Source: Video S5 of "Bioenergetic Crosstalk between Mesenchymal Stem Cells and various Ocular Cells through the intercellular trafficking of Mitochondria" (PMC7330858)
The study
The authors co-culture human MSCs with ocular cells (corneal endothelial cells, the ARPE-19 retinal pigment epithelium line and the 661W mouse cone photoreceptor line) and use confocal microscopy to follow mitochondria that originate in the MSCs.

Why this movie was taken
It belongs to the part that follows MSC-derived mitochondria in recipient cells. It is a live time-lapse of 661W cells that had been co-cultured with MSCs. Blue: CellTrace violet, labelling the cytoplasm of 661W cells. Green: Mito-COX8-GFP, expressed in the MSCs before co-culture, so green marks mitochondria of MSC origin. Magenta: lysosomes of the 661W cells (fluorescent lysosome marker); overlap of colours may look white. Single merged panel; the text and the arrowhead were added by the authors. Scale bar 20 µm. Frame interval, total duration and time after co-culture are not stated for this movie, and no clock is visible in the supplied frames.

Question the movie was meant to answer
Where are the MSC-derived mitochondria and the host lysosomes in relation to the 661W cells, and how do their positions change over time?

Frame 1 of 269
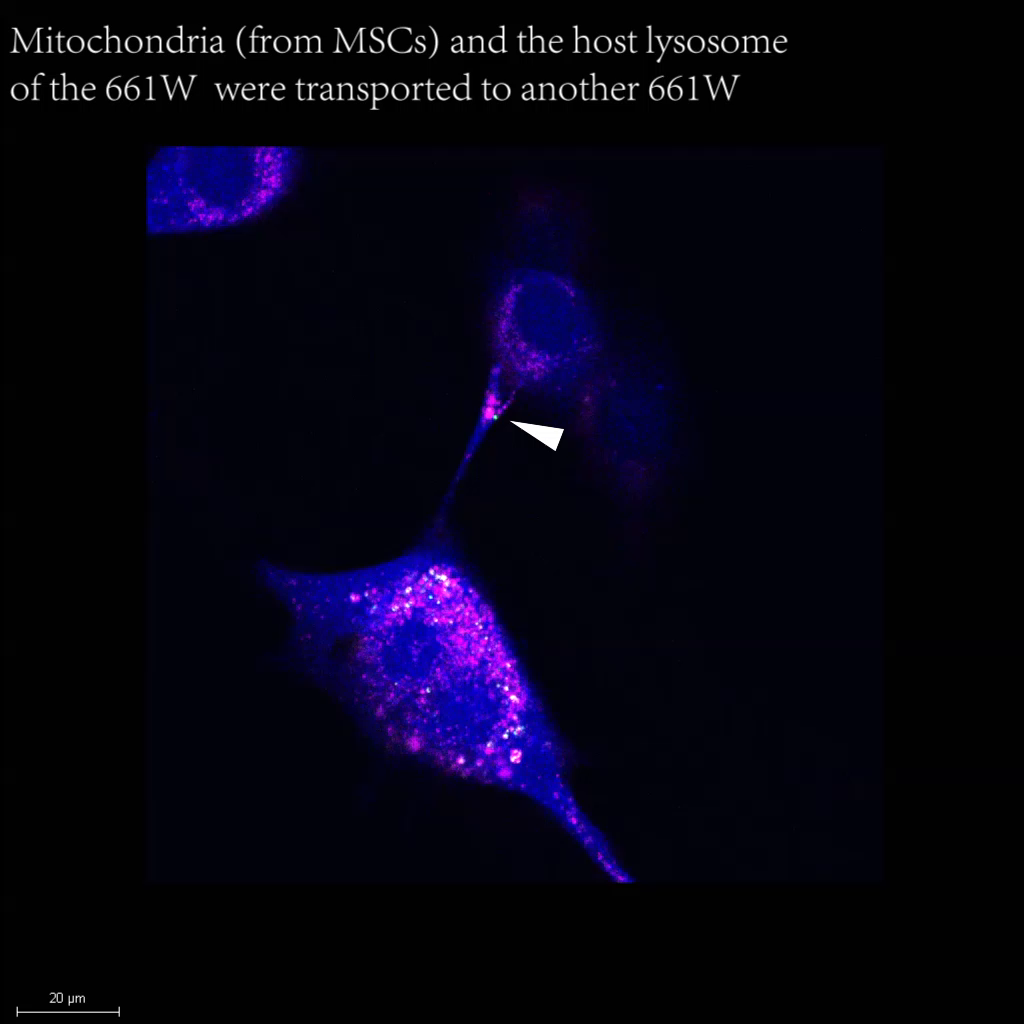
The 661W cells, a cone photoreceptor line, have been co-cultured with MSCs, which in other systems donate mitochondria through tunnelling nanotubes, vesicles or gap-junction-dependent contacts. COX8-GFP sits inside mitochondria and was expressed only in the MSCs, so GFP within a CellTrace-filled 661W cell marks donated material. The host can keep such mitochondria in its cytoplasm, send them to lysosomes for degradation, or perhaps pass them on; the movie probes that last route.

The large 661W cell has evidently already received MSC mitochondria, since GFP puncta are scattered through its crowded perinuclear lysosomes. Many overlap the lysosome marker, which suggests engulfment but could also be close apposition below confocal resolution. The puncta are small and separate, so the donated mitochondria are probably fragmented. Two nucleus-like areas lacking lysosomes hint that this cell is binucleate.

A thin process, roughly 30 µm long and containing host cytoplasm, reaches from this cell to a smaller 661W neighbour, which has perinuclear lysosomes but no obvious GFP. Near the neighbour, the process widens around a lysosome cluster with one GFP punctum beside it (arrowhead). Microtubule motors probably carried both there, but a single frame shows neither direction nor whether the two cytoplasms are continuous.

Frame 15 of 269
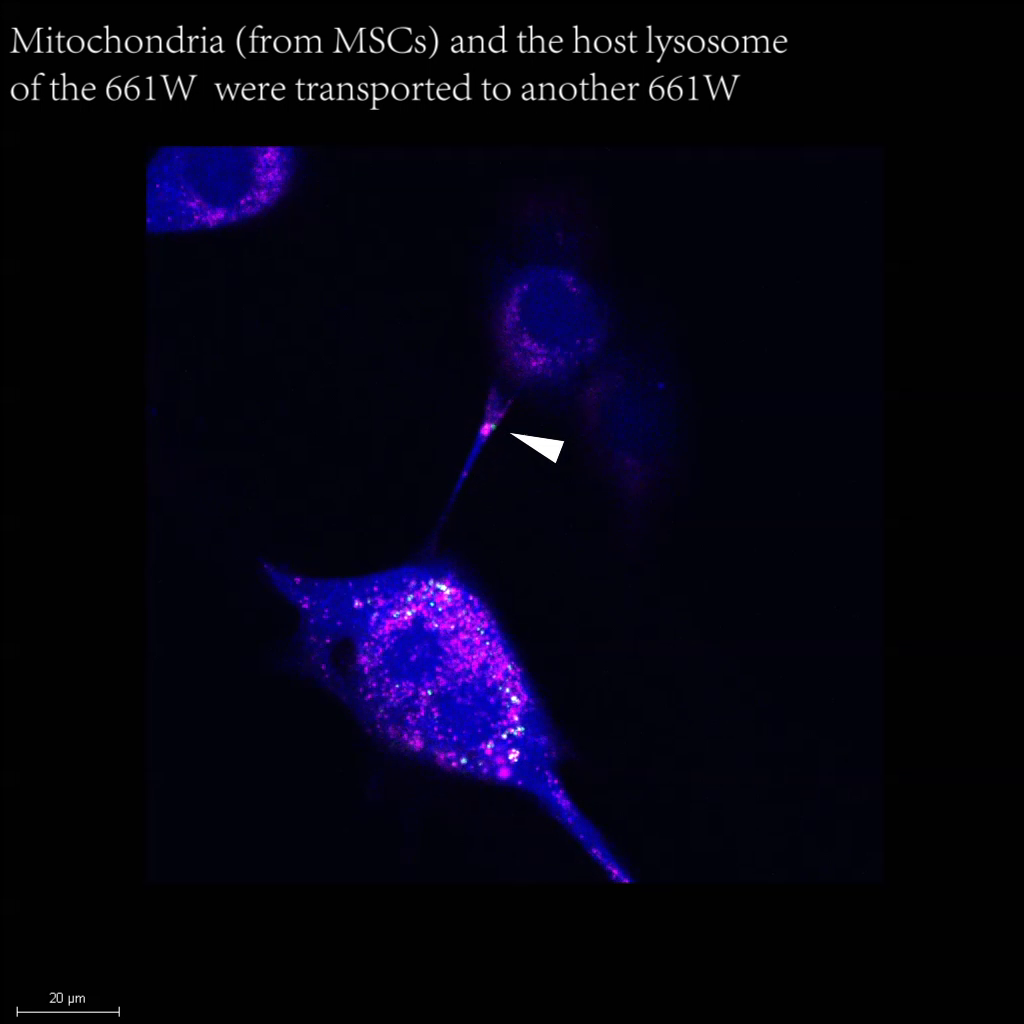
The lysosome cluster moves toward the large 661W cell, away from the neighbour, and its adjoining MSC mitochondrion follows more slowly. The lysosomes travel about 3.4 µm down the process, as does a separate small lysosome ahead of them, while the GFP punctum moves under 2 µm. The mitochondrion, at first level with the cluster, therefore ends just behind it, so the two are close companions but not rigidly tethered. The loose, elongated cluster becomes a compact spot at the narrow end of the widening.

The large cell is itself contracting: its margin facing the neighbour, and the organelles beneath it, draw back nearly 2 µm while another cell in the field stays still. The forked widening shifts the same way and its arms start to lose their overlap with the neighbour. Part of the displacement is therefore probably the process being pulled, with motors or flow moving the lysosomes faster. The process also tapers more sharply where it leaves the large cell, which fits tension at its base, although a small focus change could contribute.

Inside the large cell, lysosomes and GFP puncta stay perinuclear. No GFP has visibly entered the neighbour, so transfer is not yet shown.

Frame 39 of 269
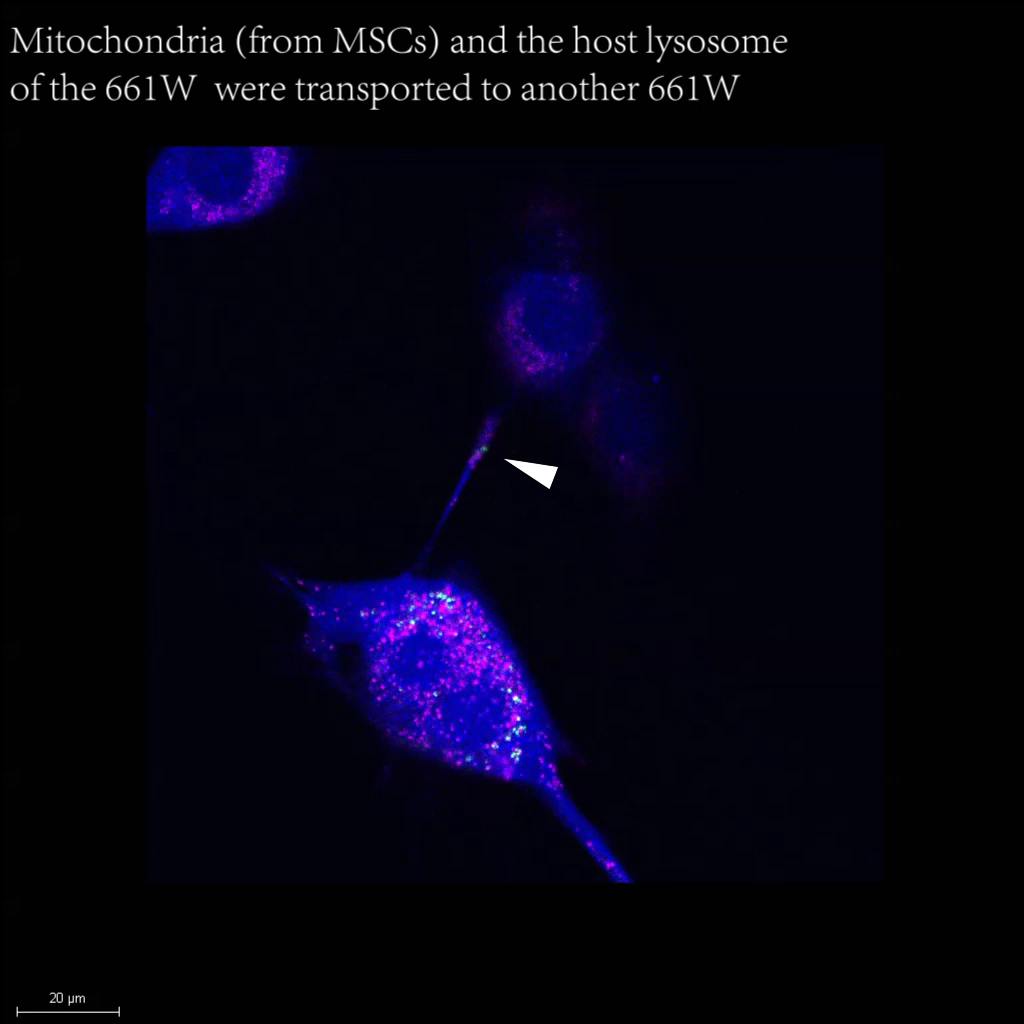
The process is letting go of the neighbour and shortening toward the contracting large 661W cell, carrying its lysosomes and MSC mitochondrion with it. The GFP punctum moves another 4.6 µm steadily toward that cell, and the separate lysosome farther down the process moves slightly more, about 5.6 µm. Meanwhile the large cell's facing margin and the organelles beneath it retreat roughly 2 µm and its outline shrinks by about a tenth. This shared motion favours retraction or bulk movement of the process, probably under pull from the cell, over motors hauling one cargo, though collective transport remains possible.

The forked widening, whose arms overlapped the neighbour's edge at the start, narrows to a slim, blunt end while the neighbour's body stays put, so a gap of roughly 7 µm opens between them. The arms have probably detached or been drawn out, though a thin link outside the focal plane could remain. The base also slides sideways along the large cell's edge.

The compact lysosome spot loosens into several puncta, mostly just ahead of the GFP, and a second, fainter GFP punctum becomes visible a little over 1 µm ahead of the first. Transfer into the neighbour is still not visible.

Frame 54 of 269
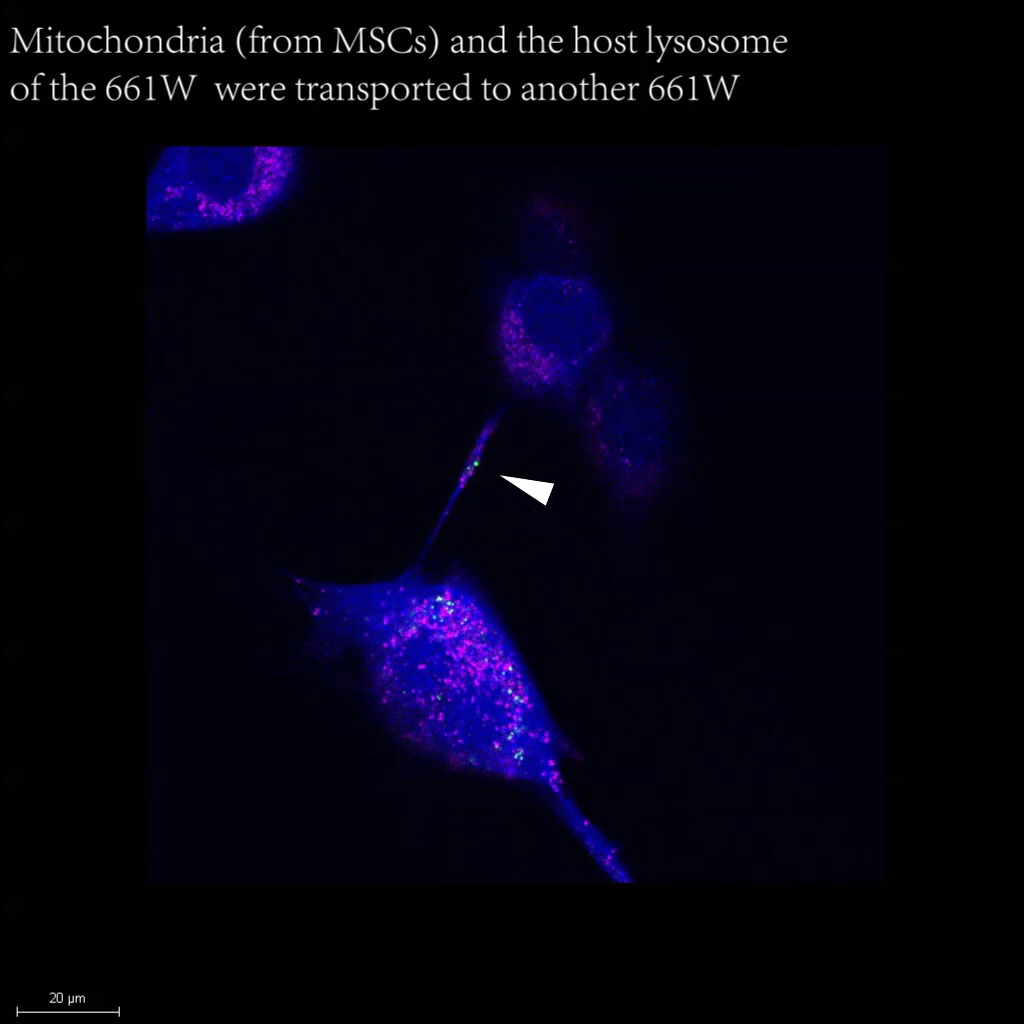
The MSC mitochondrion and its lysosomes keep moving toward the large 661W cell, but now they appear to travel along the process rather than with it. The brighter GFP punctum advances a little over 3 µm, its fainter partner staying just ahead, while the distal end of the process hardly moves. Lysosomes lie on both sides of the pair over roughly 10 µm, with the lone small lysosome farther ahead. Simple shortening of the process therefore no longer explains everything: slow microtubule-based transport or cytoplasmic flow fits better, although stretching of the process could contribute.

The base of the process broadens into a small cone at the large cell's edge, probably because the process is under tension and still anchored distally. A faint extension points toward the neighbour, so a thin link remains possible. The focal plane shifts upward abruptly at the end of the interval, sharpening the neighbours and revealing more of the distal process and its trailing lysosomes. The wider lysosome spread, the still tip, the brighter GFP in the process and the fewer lysosomes in the large cell are therefore partly optical. The neighbour still shows no clear GFP.

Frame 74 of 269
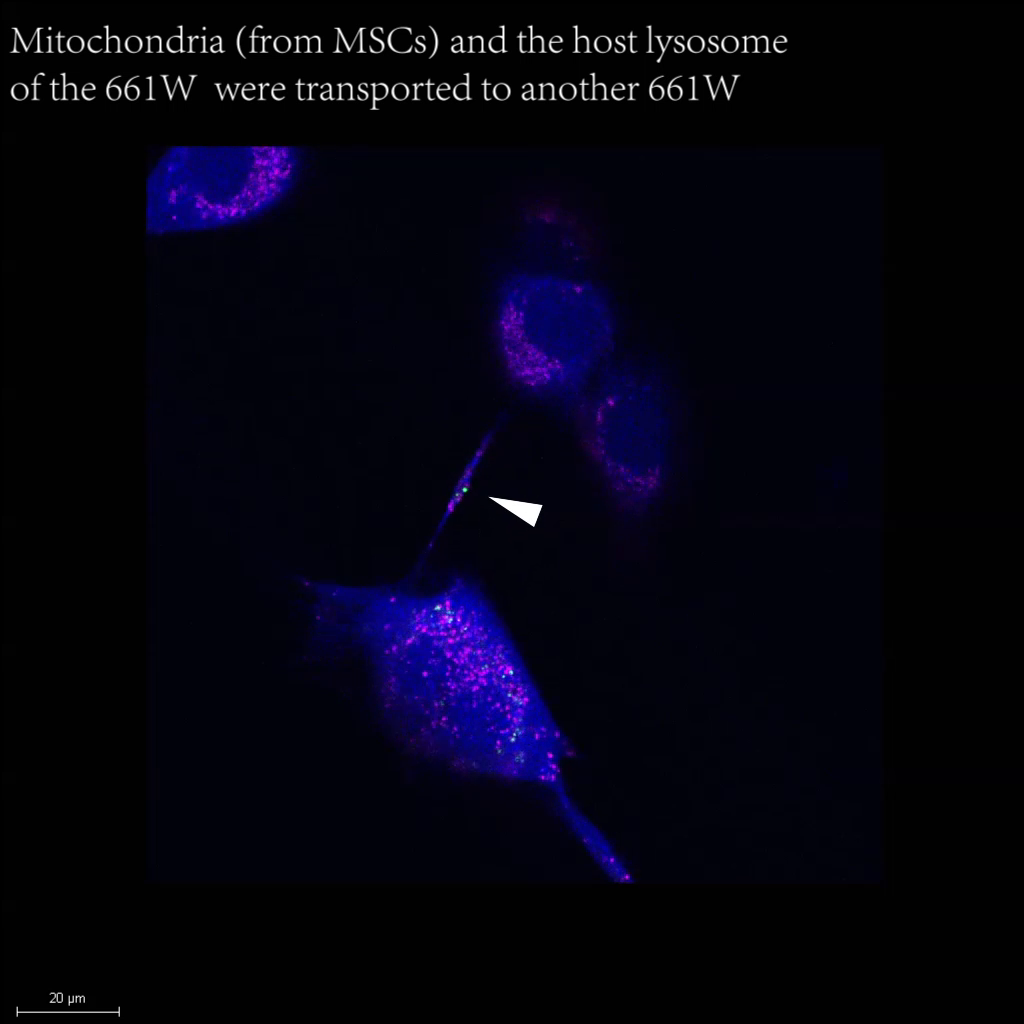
The process is now carrying its MSC mitochondrion and lysosomes toward the large 661W cell as one group. The GFP punctum and leading lysosomes advance steadily by about 5-6 µm, a small lysosome ahead of them travels at least as far, and their spacing barely changes. The swollen, cargo-bearing stretch of cytoplasm moves with them, leaving a faint thread that points toward the neighbour. This favours a bolus of cytoplasm draining along a still-anchored process, perhaps by contraction or flow; dynein pulling several linked organelles could look similar.

The steady direction challenges the first note's assumption that the large cell is the donor: it may instead be the recipient, or be recovering its own cargo. The neighbour shows no clear GFP even as it and the cell beside it come into sharper focus, so the mitochondrion's origin stays unknown. The punctum is still roughly 20 µm from the large cell body, so delivery is not yet shown.

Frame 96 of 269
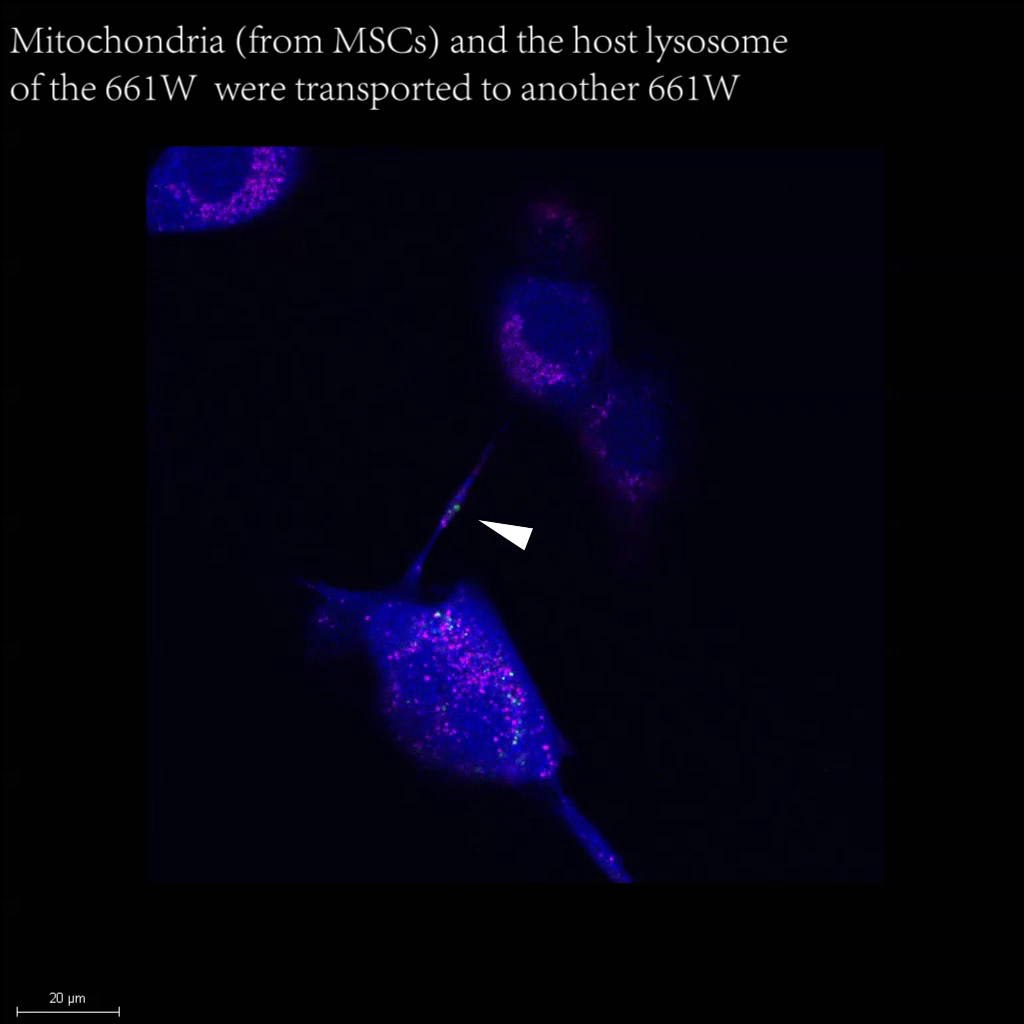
The process keeps delivering organelles toward the large 661W cell, and its cytoplasm may now be accumulating at the base. The MSC mitochondria and adjoining lysosomes move another 3-4 µm, about a third slower than before, while the small lysosome ahead covers about 5 µm and reaches the foot of the process. There the CellTrace-filled base thickens into a brighter cone, and the distal stretch becomes sparser in lysosomes. This fits cytoplasm draining toward the cell body, although a slight focus change could also brighten the base.

Because the leading lysosome pulls ahead by about 1 µm, the organelles are not locked into one rigid bolus. Uneven flow, or dynein acting separately on each along shared microtubules, could produce this.

The GFP remains a close pair, a bright punctum with a fainter one about 1.4 µm ahead, and this spacing has not changed since the previous note. The two are probably held together or share the same small volume of moving cytoplasm. They remain about 17 µm from the large cell along the process, which has not yet received them, and the neighbour still shows no clear GFP.

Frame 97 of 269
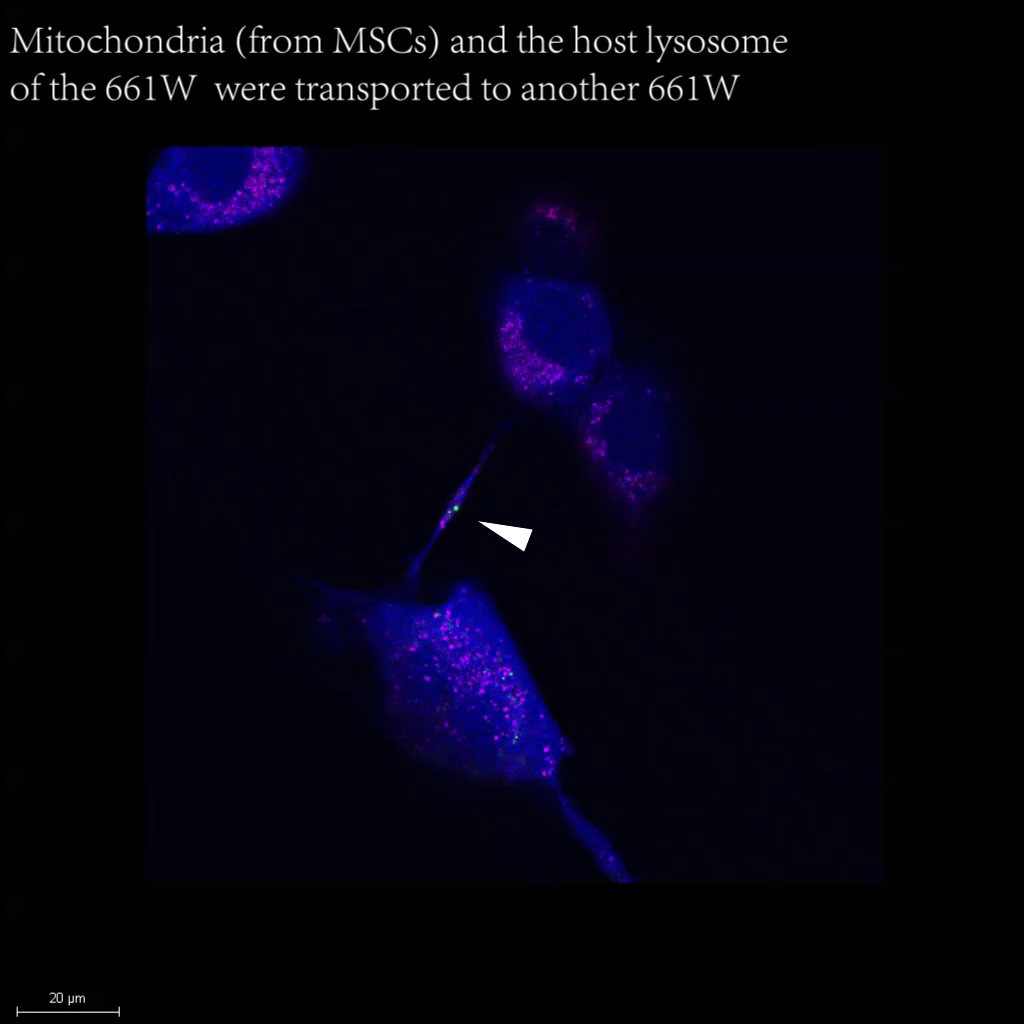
The organelles and cells hardly move over this single frame. What changes is the optical section, which has probably shifted upward: the large 661W cell's flat side extension and many of its peripheral lysosomes fade, while lysosomes in the rounder neighbours sharpen.

The middle of the process, with its MSC mitochondria, becomes crisper as its base fades, so the process probably slopes up from the large cell and runs above the substrate. Tunnelling nanotubes in other cultures also hang free, but a stretched retraction fibre could do the same. The gap now seen at the base is therefore probably not a break, and the thicker base and arriving lysosome in my last note could partly reflect focus.

The GFP now resolves into a bright punctum and a fainter one nearer the large cell, supporting a pair of mitochondria, still beside lysosomes. The better-focused neighbour still shows no clear GFP.

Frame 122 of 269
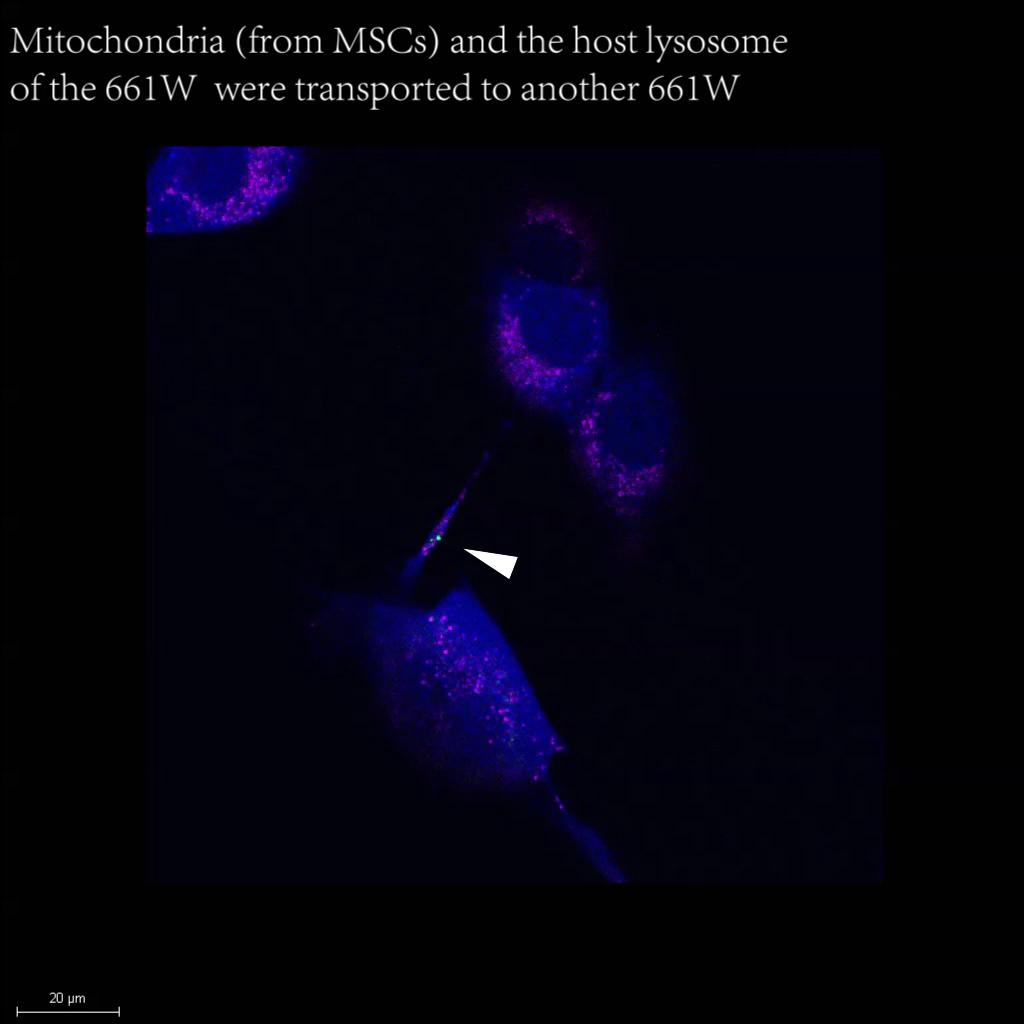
The process keeps carrying its MSC mitochondria and lysosomes toward the large 661W cell, and they are now closing on its base. The GFP pair advances steadily by about 6-7 µm with the leading lysosomes at nearly the same pace, leaving the pair roughly 12 µm from the cell body. The swollen, CellTrace-filled stretch travels with them and nearly meets the basal cone, which itself moves only about 2 µm.

Behind it, the process thins to a thread with a few trailing lysosomes, while its far end hardly moves. The whole process is therefore not simply shortening; a bolus of cytoplasm draining along an anchored fibre fits best, although coordinated dynein transport along shared microtubules remains possible.

Lysosomes and GFP fade inside the large cell as the neighbours sharpen, so continued focus drift is likelier than degradation. The direction strengthens the case for the large cell as recipient, but neither the cargo's origin nor its delivery has been seen.

